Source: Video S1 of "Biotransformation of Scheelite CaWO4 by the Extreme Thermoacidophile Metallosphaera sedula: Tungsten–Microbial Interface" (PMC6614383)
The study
The authors culture the heat- and acid-loving archaeon M. sedula aerobically at 73°C in acidic medium (initial pH 2.0), with added CO2 and particles of scheelite (calcium tungstate, CaWO4, with iron and manganese impurities) supplied as the energy source. They examine the interaction between cells and mineral using light and electron microscopy, spectroscopy and metal analysis of the medium.

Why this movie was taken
It is part of the basic description of the scheelite cultures. Cells were stained by a modified DAPI procedure (DAPI is a blue-fluorescent dye that binds DNA) and recorded by epifluorescence on a Nikon Eclipse 50i with a ProgRes MF cool camera (excitation 377/50 nm, emission 447/60 nm). The file is one greyscale panel, 640 by 480 pixels, 251 frames; brighter means more fluorescence. No clock, scale bar or labels are visible in the first and last frames; frame interval, magnification and temperature during filming are not stated. The paper does not say which spots are cells or mineral particles.

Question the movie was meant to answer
What do stained M. sedula cells from scheelite cultures look like under epifluorescence, and how do they behave over time?

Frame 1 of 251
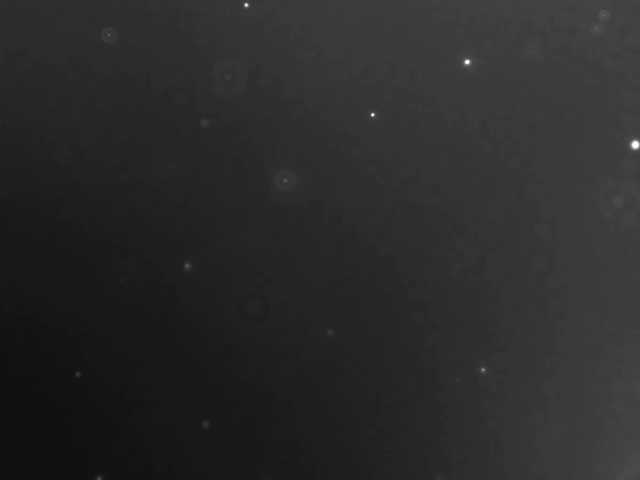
Metallosphaera sedula is a roughly micrometre-sized, irregularly round archaeon, known from other work to live in hot acid by keeping its cytoplasm much less acidic than its surroundings behind a tetraether-lipid membrane and a protein S-layer. It can oxidise reduced iron and sulfur with oxygen, sending the electrons through membrane-bound oxidases and fixing CO2 with the energy gained. Here scheelite is the supplied energy source, probably used through its oxidisable metals, since the tungsten in tungstate is already fully oxidised. DAPI marks DNA, so it can show where cells are and whether they stay put, drift or swim, but it does not report metabolism or viability.

At the start, the stained population is sparse and mostly dispersed: about a dozen compact points lie well apart, with no large aggregate or biofilm. Several are sharp and others blurred or ringed, as expected for small bodies at different depths in a liquid film, so their brightness is not a measure of DNA content. The small round points fit single cocci, but dye-binding mineral grains or debris could look the same, and the brightest may be clumps. One frame cannot reveal movement; later frames must separate drift and Brownian jitter from archaellum-driven swimming.

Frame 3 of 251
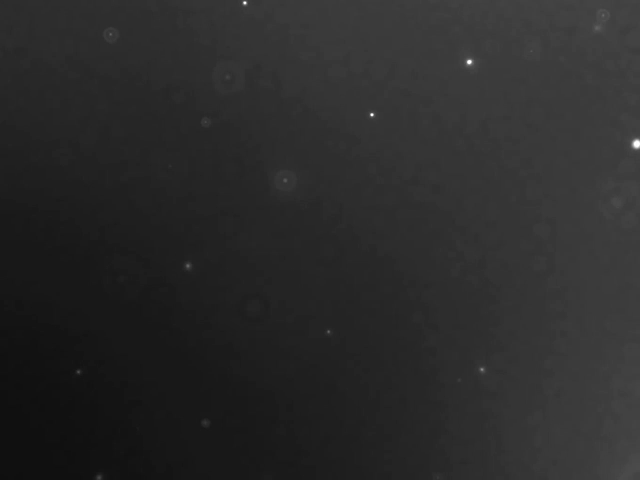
The suspended bodies are already moving independently. Over these three frames most shift by less than about one body width, and in different directions: two of the bright bodies near the top move apart sideways, a fainter one on the opposite side of the field moves another way, and the ringed body near the centre stays put. Such mixed steps argue against pure bulk flow or stage movement and fit Brownian motion of roughly micrometre-sized objects, although a weak shared drift could be hidden beneath it. A faint body below the centre sharpens while staying almost in place, so it has probably moved slightly in depth, which supports free suspension rather than attachment.

No body makes the long, directed run expected of a fast swimmer, but two frame steps are too few to exclude slow archaellum-driven motility. Jitter also cannot tell living cells from dead cells or mineral grains, since all diffuse alike. The population remains dispersed, with no visible joining or division.

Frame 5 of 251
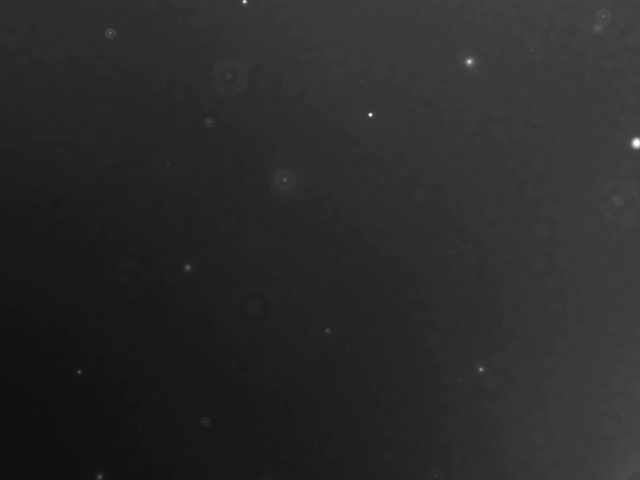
The suspended bodies are wandering in depth as well as sideways, each independently. The bright body in the upper part of the field loses its sharp core and gains a halo, while the ringed one far across from it tightens and brightens, and another ring between them widens slightly. The ringed body near the centre keeps its size, which argues against a focus change shared by the whole field. The first body's dimming therefore probably means it left the focal plane, rather than that its DNA stain was lost.

Lateral steps stay small and mixed: a faint ringed body moves one way while the sharp bright one nearby moves the opposite way. This extends the evidence for three-dimensional Brownian motion of free bodies. The largest bright body, at the field's edge, hardly moves, but neither do several others over so short an interval, so this gives no sign that it is heavier or stuck to the glass. No directed swimming, joining or division is visible.

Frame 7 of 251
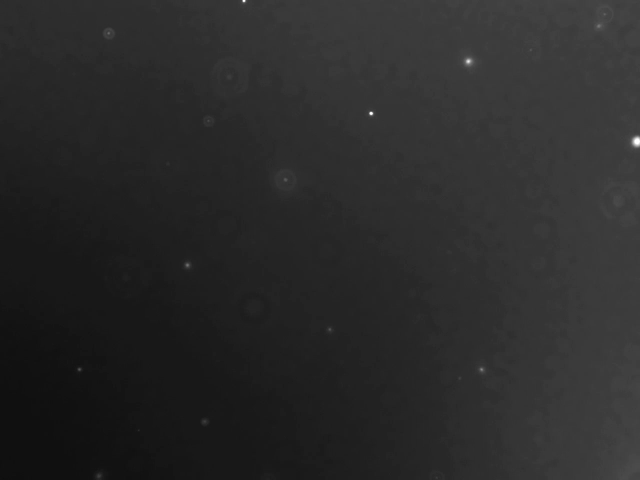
The suspended bodies keep diffusing individually, but a weak shared drift may now underlie the jitter. Most of those that shift clearly move toward the top of the field, by a few tenths of a body width at most, while their sideways steps remain mixed. Two bright bodies, one high and one low in the field, gain almost nothing in that direction; random steps of similar size can hide so weak a drift over two frames, so slow liquid flow and specimen movement both remain possible. The large bright body at the edge also creeps upward, as a free body carried with the others would.

One small ringed body low in the field contracts into a compact blur, probably by moving in depth toward the focal plane. The broad, dim rings barely move, but two steps are too few to tell strongly defocused bodies from deposits on glass or optics. No body makes a directed run, so nothing requires archaellum-driven swimming.

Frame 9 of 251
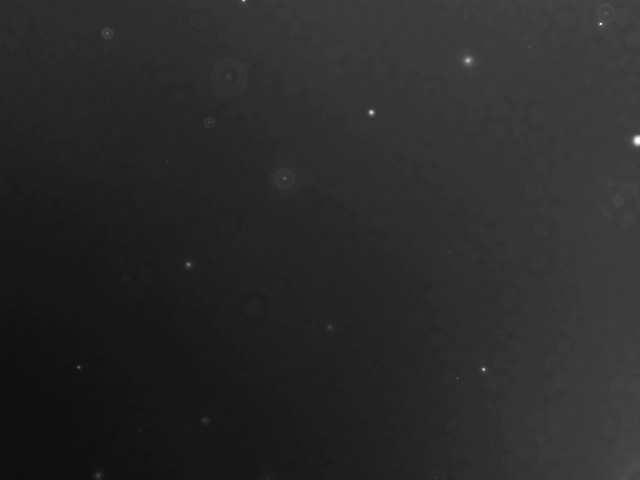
The suspended bodies keep diffusing independently on top of the weak shared drift, which now looks more persistent. Most again creep toward the top of the field, including the large bright body at the edge, but a small ringed one in the upper left steps slightly the other way. Low on the right, a bright body and its faint neighbour move apart sideways. Neighbours in the same flow would be carried together, so their separation favours Brownian jitter and shows no sign that they are joined.

The bright member of that pair and a body near the upper right corner become sharper over both steps, while the two brightest bodies in the upper field blur. Random motion in depth explains this, but a slight focus shift could also sharpen bodies on one side of the focal plane and blur those on the other; the largely unchanged rings make a large shift unlikely. These brightness changes therefore probably report depth, not DNA content. No body makes a directed run that would indicate swimming.

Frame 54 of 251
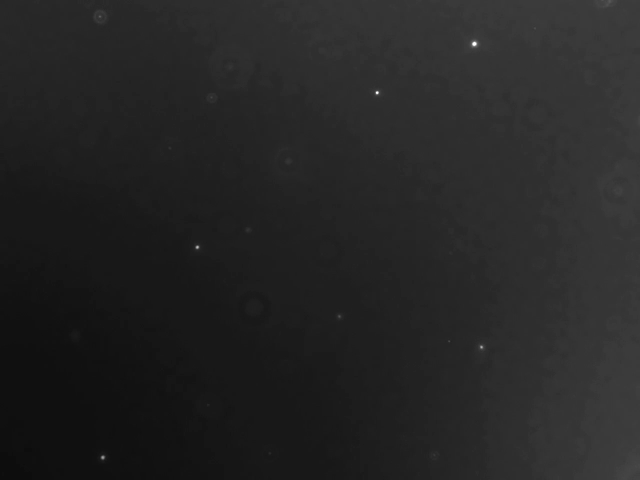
The suspended population is being carried together while each body continues its own random walk. Most have moved about one and a half to three body widths toward the top of the field, but with individual differences that grow over the longer interval, as diffusion predicts. The faint neighbour of the bright body low on the right has moved farther and slipped from slightly below it to slightly above. This confirms that they are not joined, and its longer path may simply reflect faster diffusion of a smaller object. The shared part could be liquid flow or slow specimen drift, neither of which requires archaellum-driven swimming.

Depth wandering continues: several bodies sharpen, a lower-left one fades to a blur, and a new faint body appears near the centre, having come through sharp focus from another depth. The large bright body has almost left the field. The broad rings move with the rest, so they are out-of-focus bodies, whereas a ring below the centre stays fixed; its rim is darker than the background, so it is probably a shadow on the optics rather than a stained body.

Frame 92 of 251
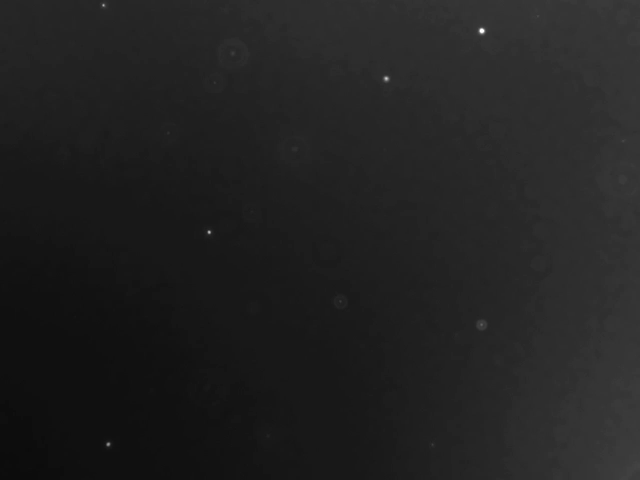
The stained bodies are still suspended and keep diffusing individually while a steady shared drift carries them. Nearly all move about one and a half to three body widths toward the top of the field. Their sideways shifts range from almost none to about one and a half body widths, which fits Brownian motion added to the drift. Sharp bodies and broad, defocused ones travel similar distances upward, so the flow does not vary strongly with depth. Fairly uniform flow or specimen drift is likelier, and nothing requires archaellum-driven swimming.

Depth wandering remains mixed. The bright body low on the right and the one below the centre spread into rings, while a ringed body near the top left becomes compact and several bright bodies stay sharp. The small neighbour low on the right fades to a barely visible disc, probably because it changed depth. The fixed ring below the centre has lost contrast in place, but its rim is a dip in the background, not a stained object, so this is no evidence of a cell stuck to the glass. No joining or division is visible.

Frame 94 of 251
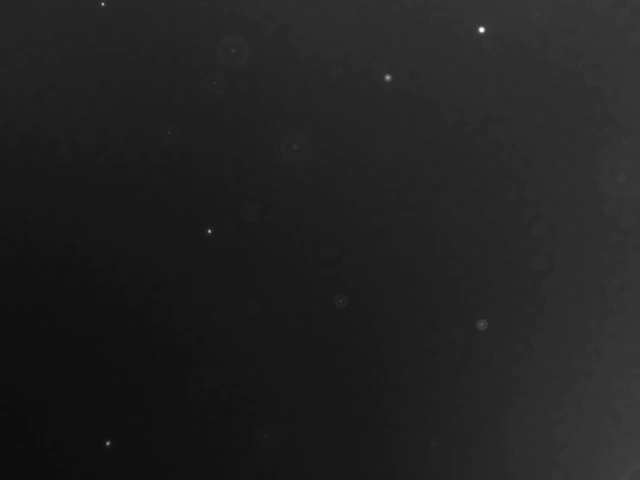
The stained bodies keep diffusing in three dimensions, and one now shows how readily depth wandering reverses. The less bright of the two prominent bodies at the upper right, already haloed, tightens toward a sharp point, then spreads into a wider haloed blur one frame later while stepping slightly sideways. Its brightest neighbour and the sharp body left of centre stay compact, so a shared focus change is unlikely. The first body probably moved briefly toward the focal plane and then away from it, as Brownian motion allows; DNA or bound dye would hardly change and recover so fast.

The shared upward drift adds only a fraction of a body width. Two broad rings in the upper field advance slightly more than most sharp bodies, but two steps are too few to show depth-dependent flow. No directed swimming, joining or division is visible.

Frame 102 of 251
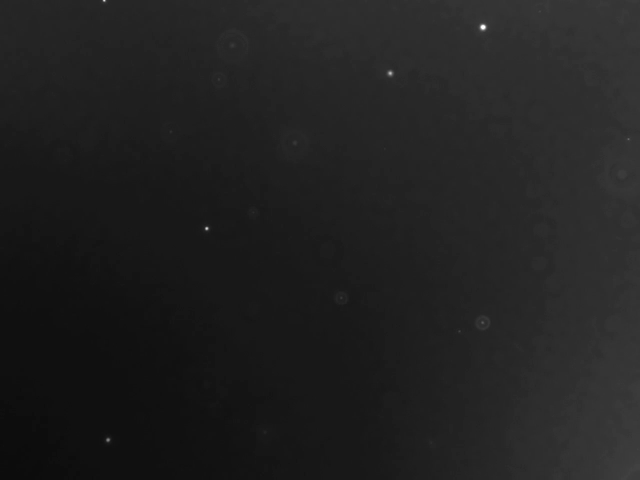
The stained bodies remain free in the liquid, each diffusing on its own while the slow shared drift continues. Most advance a fraction of a body width to about one width toward the top of the field, but a faint ringed body left of centre slips slightly back, and its sharp neighbour steps sideways away from it. Broad, defocused bodies show little lead over sharp ones, so the hint of depth-dependent flow fades.

Depth exchange brings faint bodies into view: a small point appears beside the ringed body low on the right, and another near the right-hand edge. The first contracts step by step from the faint disc left by the earlier low-right neighbour, so it is very probably the same body returning to focus. Meanwhile the ringed body low on the right spreads slightly, and the less bright upper-right one keeps its halo before tightening again. Such opposite changes fit individual vertical diffusion better than altered DNA staining. No directed run suggests swimming, and none of the bodies visibly joins or divides.

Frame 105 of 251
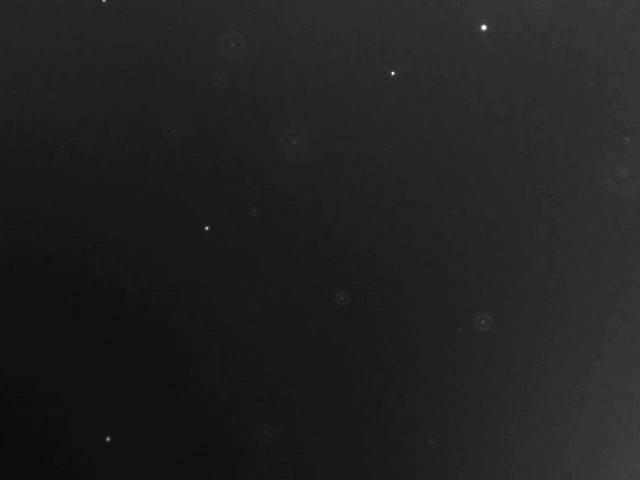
The less bright of the two prominent upper-right bodies returns to the focal plane, completing another cycle of its depth wandering. It tightens step by step from a haloed blur to a sharp point over three frame steps while moving slightly sideways. Such a smooth recovery fits a body moving vertically through liquid; its DNA stain need not have changed.

Other bodies leave focus meanwhile. The thin rings low on the right and near the centre widen a little, and the small point at the right-hand edge dims, whereas a broad ring in the upper left contracts slightly. A small shared vertical shift could contribute, since bodies on opposite sides of focus would change in opposite ways, although the sharp bodies left of centre and at the lower left barely alter.

The upward drift is very weak here, and the brightest body even slips back slightly, as Brownian steps over so short an interval allow. No directed swimming, joining or division is visible.

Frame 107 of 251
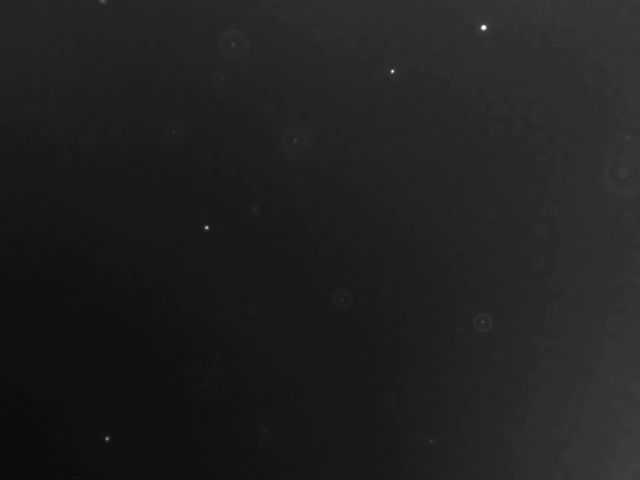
Several suspended bodies move out of focus at different rates, as expected from individual diffusion in depth. The small point beside the ringed body low on the right spreads into a barely visible blur within one frame step. The ring near the centre widens by roughly a third in that step and fades, while its low-right counterpart widens only slightly and later. The body at the top left edge also loses its sharp core. Several changes in the same sense could hint at a small shared vertical shift, but they differ in timing and size, a faint point lower on the right sharpens in the same frame, and the brightest body stays unchanged. Independent motion in depth therefore explains the scene better.

Sideways and upward steps remain a fraction of a body width and differ between bodies, with no directed run. The less bright upper-right body looks slightly elongated, probably from motion during exposure or passing defocus; two frames cannot show a dividing or paired cell.

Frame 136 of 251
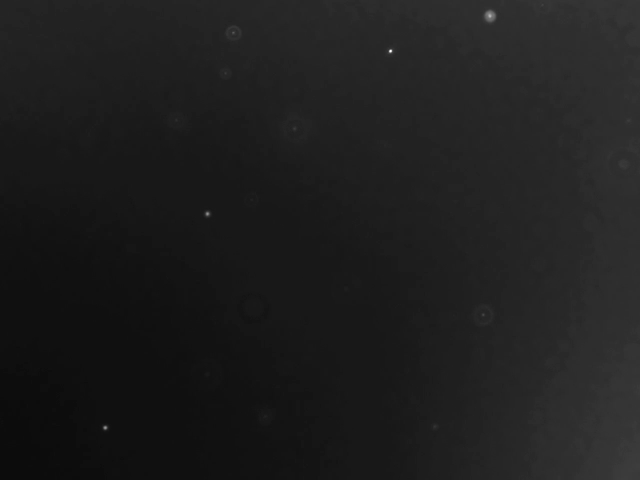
The suspended bodies keep diffusing individually while the shared drift carries them. All the trackable ones advance toward the top of the field, mostly from about one body width for the ringed body low on the right to almost three for the less bright upper-right body. Their sideways steps remain small and mixed, as random walks on a common slow flow or specimen drift would give; no directed run suggests archaellum-driven swimming.

Depth wandering now affects the brightest body, which has spread into a disc, while its neighbour stays sharp. The body left of centre had blurred but tightens gradually to a point over the last frames, so its dimming was loss of focus rather than bleaching or loss of stained DNA. An upper-left ring contracts to about half its width while the one near the centre nearly vanishes. Such opposite and differently timed changes fit individual vertical motion, not a focus shift shared by the field. No joining or division is visible.

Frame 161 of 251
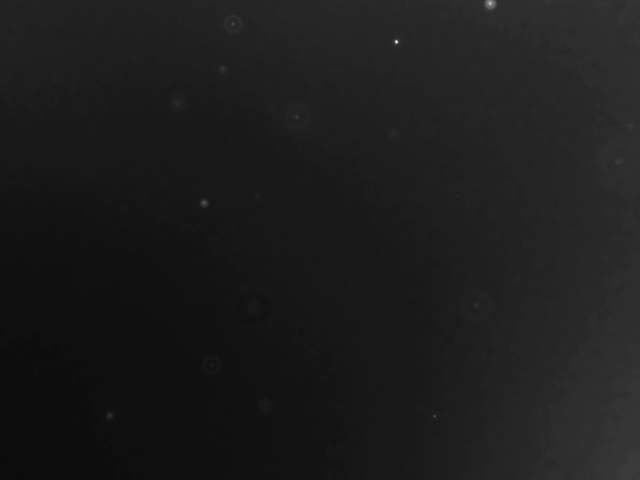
The stained bodies remain suspended, each diffusing on its own while the shared drift carries them from about half to just over two body widths toward the top of the field. Those that advance least are faint or broad bodies, some among faster neighbours, so random steps still add to the common motion.

For one frame, the sharp bodies left of centre, at the lower left and at the upper right all stretch along a similar slant, then become rounder again. Fainter bodies smear the same way, so their matching stretch points to a brief jolt during exposure, not paired or dividing cells, and allows the same reading of the earlier elongation.

The left-of-centre and lower-left bodies blur as the faint body low on the right sharpens to a tiny point, consistent with separate motion in depth. Even near focus that point is much dimmer than the upper-right body, so it may be a smaller or less stained cell, or debris. The fixed ring neither drifts nor visibly smears in the jolt, as expected of a shadow on the optics rather than a body in the sample. No directed swimming is visible.

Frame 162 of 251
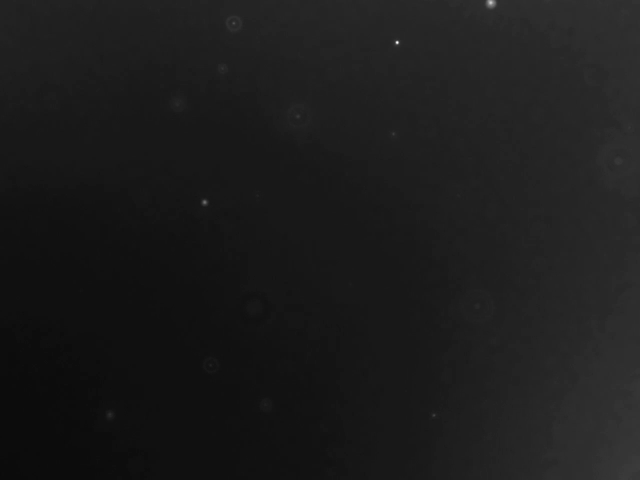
The stained bodies barely change in this single step, staying dispersed and diffusing in the liquid. Each shifts by only a small fraction of a body width, in mixed directions: the sharp upper-right body slips slightly back against the shared drift, while the faint point low on the right edges forward. Random Brownian steps can outweigh so slow a drift over one frame, and nothing suggests archaellum-driven swimming.

Small focus changes are also mixed. The point low on the right softens and the ring above it widens slightly, whereas the left-of-centre body and a faint one below the sharp upper-right body tighten a little. Individual motion in depth fits this best, although a slight focus shift could affect bodies above and below the focal plane oppositely. Changes this small are close to frame-to-frame variation and give no evidence of altered DNA content, attachment or division.

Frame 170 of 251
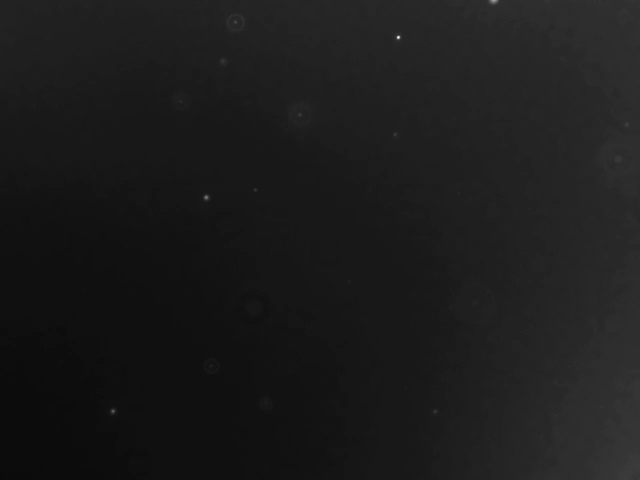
Much dimmer stained bodies are again becoming evident as diffusion in depth carries faint points into focus. The clearest lies just right of the sharp left-of-centre body: it contracts from a barely visible ring to a small blur and then a compact point, where it stays, yet remains far dimmer than its neighbour. Depth alone is therefore unlikely to explain the difference. It could be a smaller or less stained cell, with the brighter ones larger cells or clumps, or debris that binds dye. Its slight approach to the neighbour is within jitter and shows no attachment.

The lower-left body also sharpens and a faint point appears at the right edge, while the low-right point blurs and the ring above it widens. A small focus shift may contribute, but ringed bodies both contract and widen, so individual motion is still needed. Most bodies drift up to about one width toward the top, though the faint one below the bright upper-right body hardly advances; none swims directedly.

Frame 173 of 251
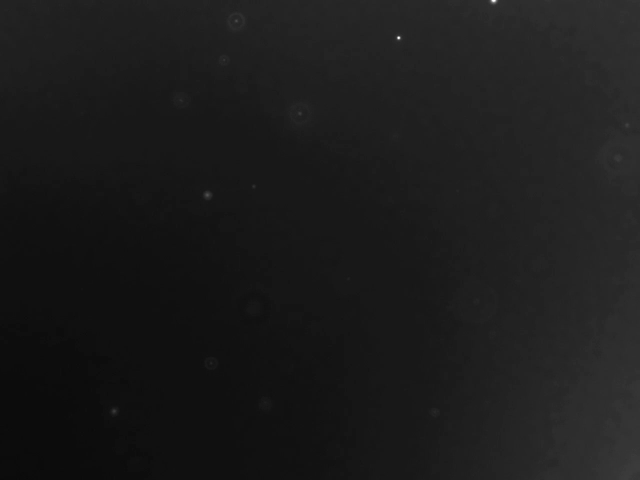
The stained bodies keep diffusing in depth, and the faintest ones are seen only while they cross a thin slice of liquid near focus. The faint body below the bright upper-right one spreads into an almost invisible blur within one frame step and stays that way, while the left-of-centre body swells more gradually into a haloed disc. The latter's dim neighbour tightens to its sharpest point, then softens slightly. Even at its sharpest it stays far dimmer, which supports a smaller or less stained cell, or debris. Counts of visible points therefore probably understate how many bodies are suspended.

The lower-left and low-right bodies also soften, whereas the lower-left ring contracts a little and the body at the top edge becomes more compact. A slight focus shift may contribute, but the upper-right body stays sharp. Steps remain around one body width or less, with no swimming, attachment or division visible.

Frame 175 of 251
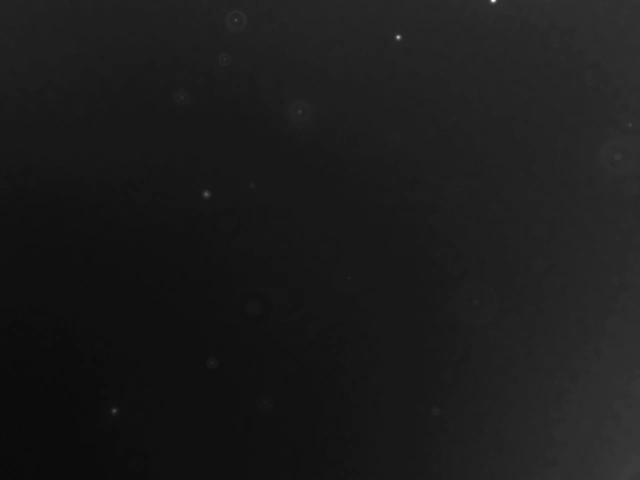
The stained bodies keep diffusing through the focal plane, and two neighbours again change places in focus. Over two steps, the dim body beside the left-of-centre one fades from a sharp point to a faint blur, while its brighter neighbour, which had been swelling, tightens slightly. That reversal fits a return toward focus better than any change in stained DNA. Both step slightly the same way but remain several body widths apart, so local flow or chance explains this without attachment.

The upper-right body, steady until now, softens as the lower-left body and the point near the right edge sharpen. A small focus shift could produce these opposite changes in bodies above and below the plane. It cannot easily explain why the uppermost ring widens while the similar lower-left ring contracts, so individual vertical motion still contributes.

The shared drift adds only a fraction of a body width for most. The right-edge point moves sideways instead, but its short step is no evidence of swimming.

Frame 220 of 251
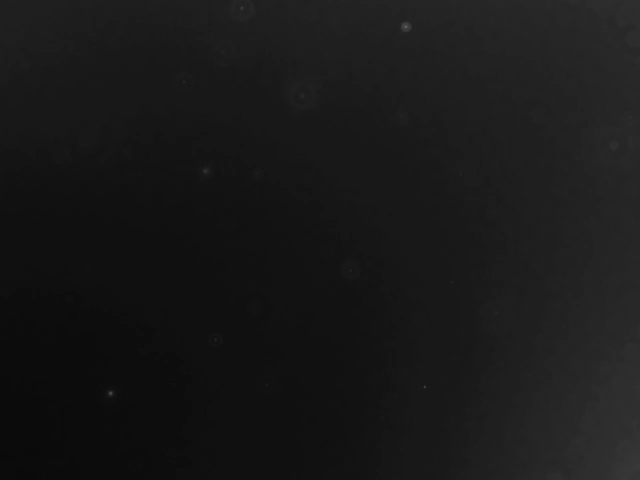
The stained bodies remain free in the liquid, and the longer interval separates two neighbours whose apparent approach had hinted at association. The left-of-centre body advances about three body widths toward the top of the field, but its dim neighbour less than two, and the gap between them widens. Independent diffusion on the shared drift explains this, and they show no sign of attachment. The other trackable bodies also advance, from about one to three and a half widths, without the directed runs expected of swimmers.

Most of the dimming is loss of focus. The upper-right body spreads into a lasting disc although its total DAPI signal hardly changes. The left-of-centre body becomes sharp partway through, then blurs within several frames, while the lower-left body stays sharp longer before softening and the low-right point becomes more distinct. These different times point to individual vertical motion, and the recovery of bright cores before softening argues against bleaching or DNA loss as the main cause. The brightest body has left the field, so fewer bright points does not mean cell loss.

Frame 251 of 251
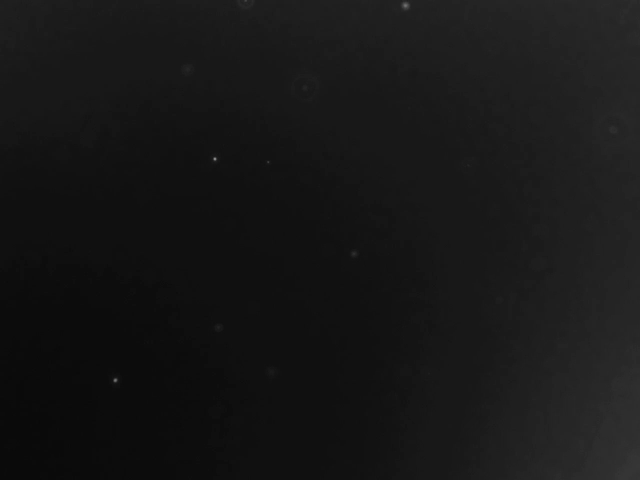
The stained bodies stay suspended to the end, diffusing on the shared drift. All that can be tracked advance toward the top of the field, from about one body width for most of the broad rings up there to about three for the upper-right body. The left-of-centre body and its dim neighbour come a fraction of a width closer, then separate again by the last frame. This reversal fits independent random walks and shows no attachment.

The left-of-centre body has recovered a sharp, bright core, so its earlier dimming was mainly loss of focus, not lost DNA; its total signal is nevertheless lower than early in the movie, so slow bleaching probably adds. The lower-left body blurs, then tightens over the last several frames, and two ringed bodies in the lower half contract to compact blurs. The neighbour refocuses too but carries only about one-sixth of the left-of-centre body's signal when both are sharp, while the low-right point disappears, probably into another depth.

No swimming, lasting aggregation or division is seen in the movie. That does not show that living cells are immotile: staining or filming below 73°C could suppress archaellum activity, and DAPI alone cannot distinguish these bodies from dye-binding debris.

